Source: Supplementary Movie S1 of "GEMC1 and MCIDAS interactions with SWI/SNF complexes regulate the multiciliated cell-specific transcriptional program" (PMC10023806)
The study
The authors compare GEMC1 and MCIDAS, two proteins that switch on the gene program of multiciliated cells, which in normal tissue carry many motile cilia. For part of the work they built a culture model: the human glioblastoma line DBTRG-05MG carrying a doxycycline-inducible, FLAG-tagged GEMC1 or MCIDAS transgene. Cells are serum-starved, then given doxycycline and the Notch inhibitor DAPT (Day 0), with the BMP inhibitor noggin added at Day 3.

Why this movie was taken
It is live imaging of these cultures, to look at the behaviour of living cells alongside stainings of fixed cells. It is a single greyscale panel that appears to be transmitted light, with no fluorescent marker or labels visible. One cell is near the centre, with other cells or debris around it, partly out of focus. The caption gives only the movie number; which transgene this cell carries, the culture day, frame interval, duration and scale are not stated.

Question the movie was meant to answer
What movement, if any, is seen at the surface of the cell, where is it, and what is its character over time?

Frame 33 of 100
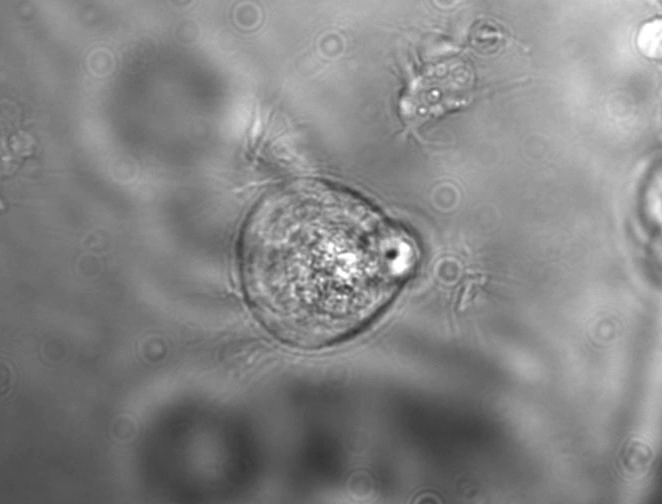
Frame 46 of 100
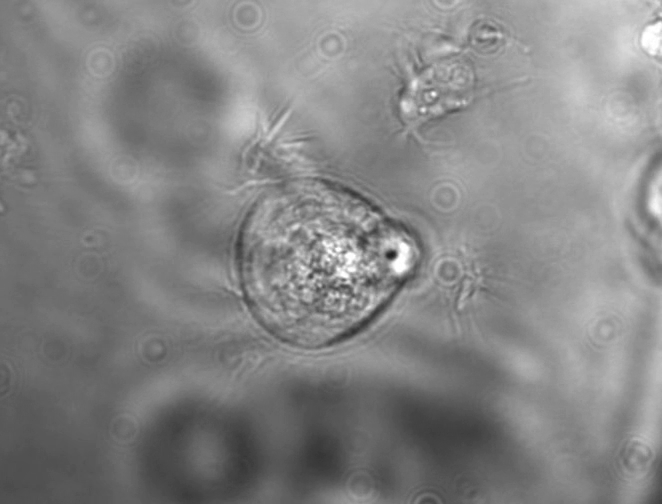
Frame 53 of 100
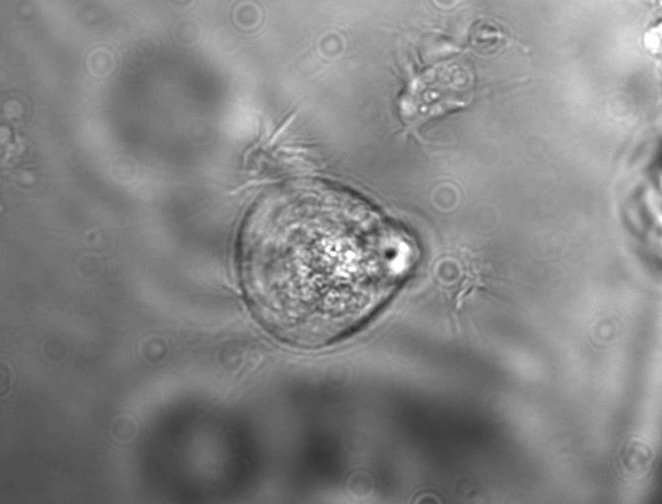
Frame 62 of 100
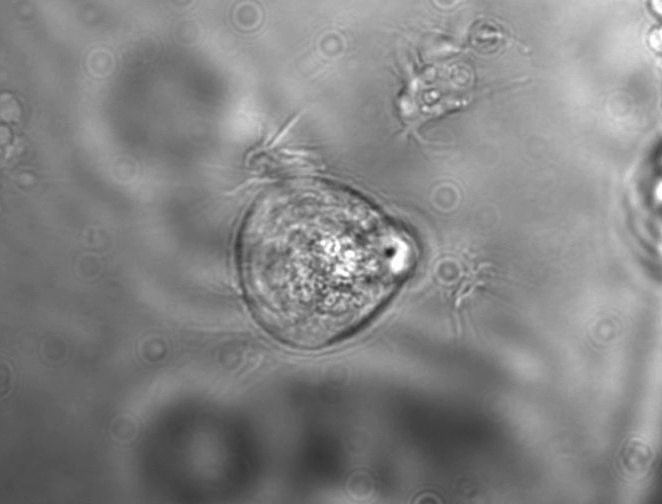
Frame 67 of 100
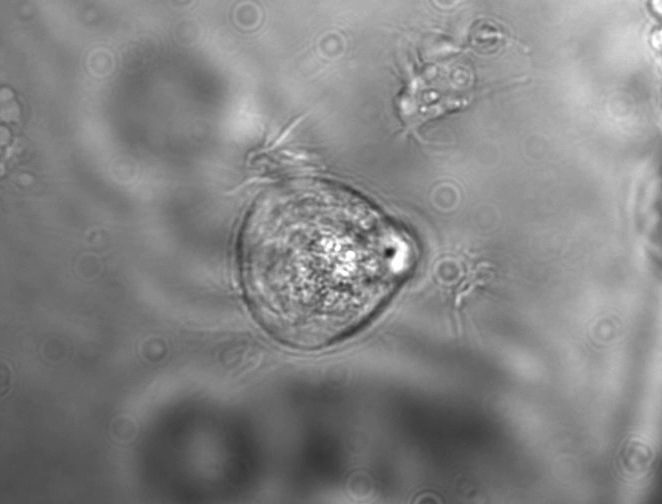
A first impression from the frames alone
Two groups of hairs on one compact footing turn the same way at different rates, then stop, without a return stroke. Seen at steady focus: straight, unbranched hairs splay from a common base. The lower group turns toward the tapered tip and lies down against the cell (roughly 40 degrees by the notes). The steeper upper group turns much less. Known: motile cilia reverse every cycle, while actin filopodia can sweep slowly about their base. Inference: unequal turning within one tuft is hard to explain by a uniform push from the medium. It fits separately remodelling actin bundles, a footing that rolls over, or non-beating cilia on a moving patch. The tuft-like layout at one pole is what makes a cilia-like reading tempting, so this is the central ambiguity of the movie.

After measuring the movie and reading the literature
Hair tuft slides and tilts once, then settles
One tuft of hair-like projections on a cell, in a culture made to switch on the multicilia program, does not visibly beat; over about 40 frames it slides and tilts one way and then settles, although hairs elsewhere on the same cell and on a second cell also move back.

What cannot be tested comes first. The movies carry no stain, scale, frame interval or uninduced control, so whether the hairs are actin or cilia, and what drives them, is open.

What is seen: one tuft on the shoulder of the cell in Movie S1 swings clockwise, fastest at frames 30-50, and settles near frame 72, while a nearby hairy fragment stays still. Focus was steady during the event. The lower hairs turned 15-22 degrees rather than 40, and the upper bundle 8-10 degrees; the method recovered known rotations. The inner parts of the hairs also travelled 16-21 pixels, against about 1-2 for the cell body. So this is one tuft carried sideways and tilting, with a modest difference between two hairs, rather than two groups pivoting on a fixed footing.

Is it general? Only in part. Of seven hair-bearing areas on two cells, three sweep one way, one drifts slowly, two reverse and one is unreadable. The reversals, in the right tuft of S1 and along the lower edge of S2, count against a 'sweep, stop, no return' rule. The timing differs between areas, which argues against flow or drift.

Beating was tested with a positive control. After the sweep the shoulder tuft has a frame-to-frame correlation of 0.988. Adding a one-pixel shake lowers it to 0.90-0.95 at periods of 2.3-5 frames, so such a beat would have shown; slower cycles of ten frames or more are not well excluded. The paper already states that live imaging revealed no ciliary beating and that the cilia do not appear motile. In the passages read, it does not describe the slow movement.

The cause is inference. A moving footing and independent, sometimes reversing hairs fit actin microspikes on a ruffling or withdrawing margin (about 55%). Fixed Day-7 cilia are spread over the cell, but only three of the seven areas are at a tip or shoulder, so position is weak evidence. Non-beating cilia carried on the same edge would look alike (32%), and slow active bending is possible (7-8%). Published filopodia sweep and drift sideways, though my rough speed, resting on one particle of assumed size, is above their mean.

Nearest known work is the source paper itself. What is new is a measured slow movement in one tuft, with similar and contrary cases beside it. Filming with a recorded interval, then staining the same cell for acetylated tubulin and F-actin, would decide. If the hairs prove to be actin, these movies would be weak evidence that cilia here are immotile.

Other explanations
1. Non-beating cilia carried passively on the same moving margin: about 32%. For: the paper's reading; over 40% of FLAG-positive cells have >10 cilia at Day 7. Against: fixed cilia are more dispersed. Predicts the same motion; needs a stain (not possible here).
2. Slow active bending by the axonemes: about 8%. For: unequal turning; reversals in 2 of 7 areas, one a zigzag. Against: in the measured tuft, straight hairs, moving footing and no cycle in 100 frames. Slow cycles (10 frames or longer) are not well excluded by the beating test.
3. Tilt through focus as the whole story: about 3%. Against: sideways travel at steady sharpness. No z-stack exists; some tilt probably contributes to angles and to fading of the lower group.
4. Flow or stage drift: about 2%. Against: still fragment, independent timing. The fragment is attached, so it is an imperfect flow gauge.
5. Fast ciliary beating, aliased: <1% for the shoulder tuft; the positive control would have shown a 1 px shake at periods of 2.3-5 frames. Exact locking of beat to frame rate is not formally excluded.

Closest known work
NEAREST OPENED: PMC10023806 (source; passages, Fig. 5, Fig. S6): same movies, reports no beating. Left as new: a measured slow slide-and-tilt in 1 tuft, a similar sweep in 2 further areas, and reversals in 2.
PMC8960877 (opened, passages): filopodia sweep and rotate by actin twist, 0.4 deg/s mean. Same: sweeping of straight hairs. Differs: labelled actin, single filopodia, known time scale.
PMC7296148 (opened, passages): actin bundles drift sideways and fuse, with retrograde flow; circular kymographs. Same: lateral travel and converging neighbours. Differs: spread fibroblasts.
PMC11555118 (opened, passages): McIdas-reprogrammed astrocytes and ventricular cells show motile cilia, about 10 Hz in brain sections. Differs: beating present.
PMC6098136 (opened, passages): Multicilin/E2f4VP16 makes multiple DNAH9-positive cilia in fibroblasts; no slow sweep in the passages read.
Other search hits were seen as titles and openings only.

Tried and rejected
40 deg turn of the lower group: measured 15-22. Fixed base: rejected, 16-21 px travel. One-way sweep as a general rule: rejected, reversals in 2 of 7 areas. All tufts on process tips: withdrawn, 3 of 7. Line-tracking of S2's left tuft, S1's right tuft and S1's left-pointing hair: hopped or stuck, not used. Upper-hair angle before frame 35: not used. High-frequency power per area: differs with local contrast, so not comparable between areas; not used. Lag-1 comparison with the fragment alone: weak because contrast and noise differ, so replaced by the injected-shake control. Absolute time: one particle of unknown size, order of magnitude only.

